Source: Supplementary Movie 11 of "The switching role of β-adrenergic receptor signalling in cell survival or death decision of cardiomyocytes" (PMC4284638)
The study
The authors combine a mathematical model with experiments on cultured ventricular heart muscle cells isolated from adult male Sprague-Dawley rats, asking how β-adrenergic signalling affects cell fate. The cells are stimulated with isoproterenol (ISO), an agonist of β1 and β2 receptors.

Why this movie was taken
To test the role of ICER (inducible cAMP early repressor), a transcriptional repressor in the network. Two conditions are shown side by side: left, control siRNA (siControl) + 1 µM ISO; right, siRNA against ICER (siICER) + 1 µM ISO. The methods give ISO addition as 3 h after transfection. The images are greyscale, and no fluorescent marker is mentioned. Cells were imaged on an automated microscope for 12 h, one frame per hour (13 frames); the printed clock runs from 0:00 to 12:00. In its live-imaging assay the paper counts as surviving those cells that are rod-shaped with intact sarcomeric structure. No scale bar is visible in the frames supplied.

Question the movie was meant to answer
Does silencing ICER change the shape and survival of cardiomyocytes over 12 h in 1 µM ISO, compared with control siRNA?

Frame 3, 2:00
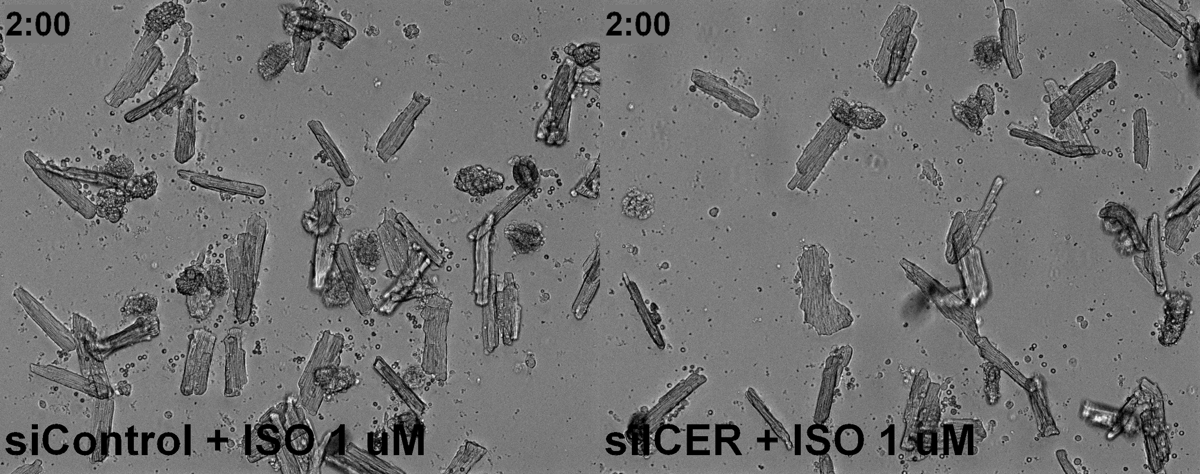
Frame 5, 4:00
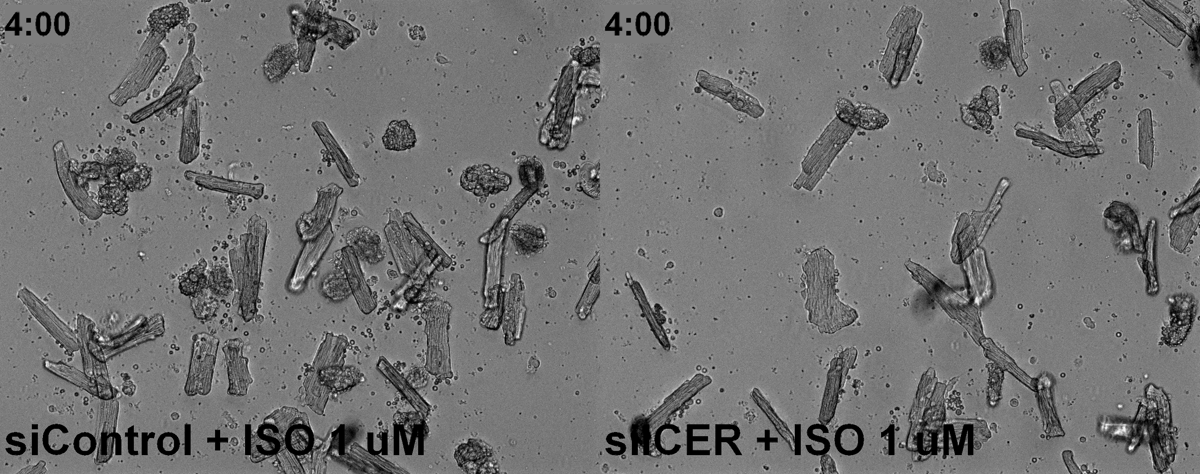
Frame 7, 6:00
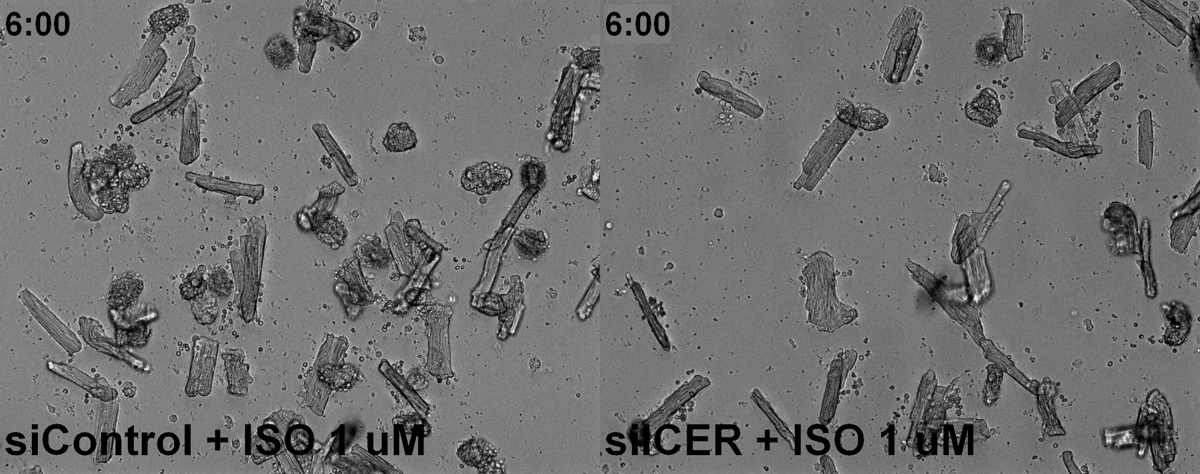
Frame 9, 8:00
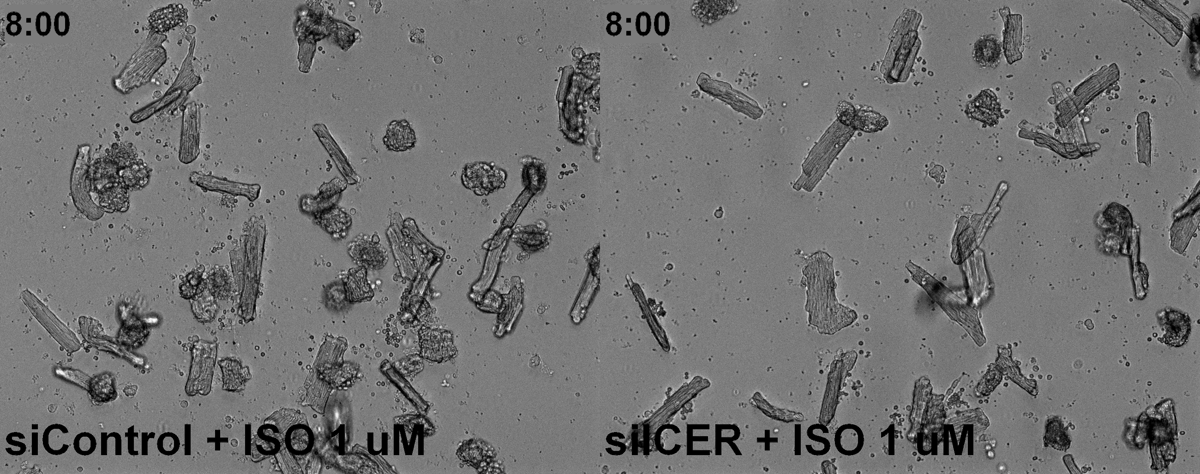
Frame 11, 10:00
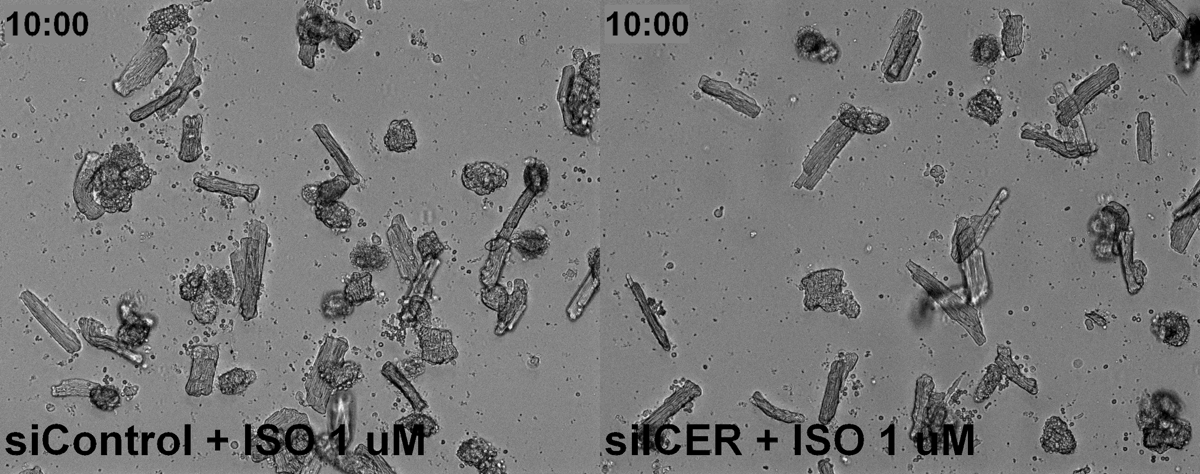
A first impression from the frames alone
Collapsed myocytes end in two distinct forms: angular cross-wrinkled blocks and rounded, blebbed granular balls. Seen: the isolated upper rod becomes a knobbly ball by 3:00, and the lower of the two overlapping central rods becomes a rounded granular body by 6:00. By contrast, the lower-right broad rod (7:00), the rod between the two round cells (by 7:00), one arm of the V (10:00) and the short dark rod (11:00) become squarish blocks with angular corners. The first two blocks keep cross-wrinkles to 12:00, so they do not turn into balls within about 5 h. Established: in adult myocytes, ATP-depletion rigor typically gives a squared form, while calcium-driven hypercontracture gives a rounded, blebbed form. Inference: ISO-treated cells may fail by two routes, with rigor-type blocks becoming commoner later. Scoring only rod versus non-rod would hide this. The curved upper-left rod becomes granular at 11:00, so the division by time is not strict.

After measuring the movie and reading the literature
Collapsing heart cells look blocky or ball-like
Of ten heart muscle cells followed as they collapsed under isoproterenol, two stayed angular blocks, three were granular lumps when first seen collapsed and two changed from squarish to lumpy, so two looks are visible but separate ways of dying remain untested.

The two-route claim needs calcium, ATP and membrane integrity in each cell at short intervals. These hourly bright-field frames hold none of that, so mechanism is untested. Shape classes also need blind scoring, which was not done; outline measurement failed.

What can be seen is a variety of collapsed shapes. I followed 10 hand-picked siControl cells. Two became angular, cross-wrinkled blocks that lasted to 12:00: the broad lower-right rod and the rod between two round cells. Three were granular when first seen collapsed: the upper rod, lower central rod and curved upper-left rod. Two went from squarish or angular to granular: the right twin rod and the low-left cell. One was intermediate. Two that the first reader called blocks, the V-arm cap and short dark rod, could not be classed. So 2 of 4 reported blocks are firm. Drift and duplicated frames do not explain this.

The division is not clean. A Movie 15 cell in ISO alone is an angular dumbbell at 2:00-4:00 and knobbly from 8:00. Texture alignment is 0.58-0.76 in intact rods. In siControl, settled blocks (0.26-0.40) tend to exceed the two new balls (0.15-0.28), which favours the first reader. Yet the broad block starts at 0.17, a pre-existing ball reads 0.27-0.49 and a Movie 15 ball 0.29-0.37. Blocks are not shown to come later.

The proposed mapping is not supported. Ionomycin, which raises calcium, gives at least 3 angular and at least 3 dark or knobbly bodies in one field, and Fig. 4h shows an angular one. Ionomycin may also exhaust ATP, so this does not exclude two routes. H2O2 bodies are mostly rounded in sampled frames, uncounted, with one possible block. One untreated cell is also angular.

I favour one range of hypercontracture shapes with some interconversion, about 60%. Against it, 2 siControl blocks and 2 ionomycin bodies did not convert while watched. Width and attachment are guesses.

The paper counts rods with intact sarcomeres and says dying cells round up; Fig. 6e plots survival only. Nearest opened is PMC10253216, where hypercontracture ends almost spherical; ISO-induced hypercontracture is mentioned in PMC12325465, and binary rod:round counting is used elsewhere. What is left as new is a wrinkled block form in a few ISO-treated cells: ordinary shape variety, of low interest until calcium and ATP are measured.

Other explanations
1. Two routes, ATP-depletion rigor (blocks) and calcium contracture (balls): about 12%. Untested. For: persisting blocks, and the texture tendency in siControl. Against: a calcium ionophore yields both forms, and 2 of 10 siControl cells plus 1 Movie 15 cell pass from squarish to granular. Ionomycin can secondarily exhaust ATP, so this does not exclude the idea.
2. Strict sequence, every block becomes a ball: about 15%. For: those same 3 cells, and the flat-sided start of the upper rod. Against: 2 of 10 siControl blocks last to 12:00 (about 5 h), and 2 ionomycin bodies last 91 frames (about 6 h by the printed clock, less if the stated 5-h movie length is right). Later conversion cannot be excluded.
3. Viewing angle, overlap or focus: about 5%. It may explain the 2 unclassifiable cells, not the 2 firm blocks, which are in focus for several frames.
Remaining about 8%: undetermined. An ISO-specific shape is unlikely, since untreated and ionomycin-treated cells show the angular form.

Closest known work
Nearest opened: PMC10253216: rat cardiomyocytes; hypercontracture as a 2-3-fold shortening to an almost spherical form, with calcium measured. Same: rod-to-ball collapse. Differs: toxin; no angular class in the passages read.
PMC12325465 (opened): hypercontracture review; mentions isoprenaline-induced hypercontracture of isolated rabbit myocytes in a preconditioning model, and lists a 2003 paper titled 'Reoxygenation-induced rigor-type contracture' (title only; not opened). Same: ISO-induced collapse and rigor-type contracture are known. Differs: no shape census in the passages read.
PMC5487341 (opened): ionophores and uncoupler FCCP in rodent cardiomyocytes; ETH129 and FCCP produce hypercontracture linked to uncoupling or ATP loss. Differs: no block/ball classes in the passages read.
PMC3921465 (opened): rod:round ratio, a binary count like the source paper's.
PMC12872633 (opened): hypercontracture as excessive shortening; myosin inhibitors.
Left as new: only the description of a wrinkled block form, and of block-to-granular change, in a few ISO-treated cells. The rod/square/round distinction in metabolic inhibition is recalled, not verified.

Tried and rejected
Outline segmentation: contours included halo, debris and neighbours, so area, aspect ratio, solidity and circularity are discarded. Single-disc coherence: position-sensitive, old-ball seed off-centre; replaced by the jittered version. That version reads 0.17 for the visibly wrinkled broad block at 7:00 and 0.52-0.53 for the visibly granular Movie 15 cell at frames 11 and 13, so it is a weak classifier of collapsed cells in either direction. The ionomycin star falls from 0.68 to 0.16 while staying angular. First crops were mis-centred. I withdraw my earlier statement that ionomycin shows the opposite of the proposed mapping: the field contains both forms. No blind scoring, full census, or counted H2O2 comparison was made. Six searches showed no title or abstract with a block-versus-ball census under ISO.

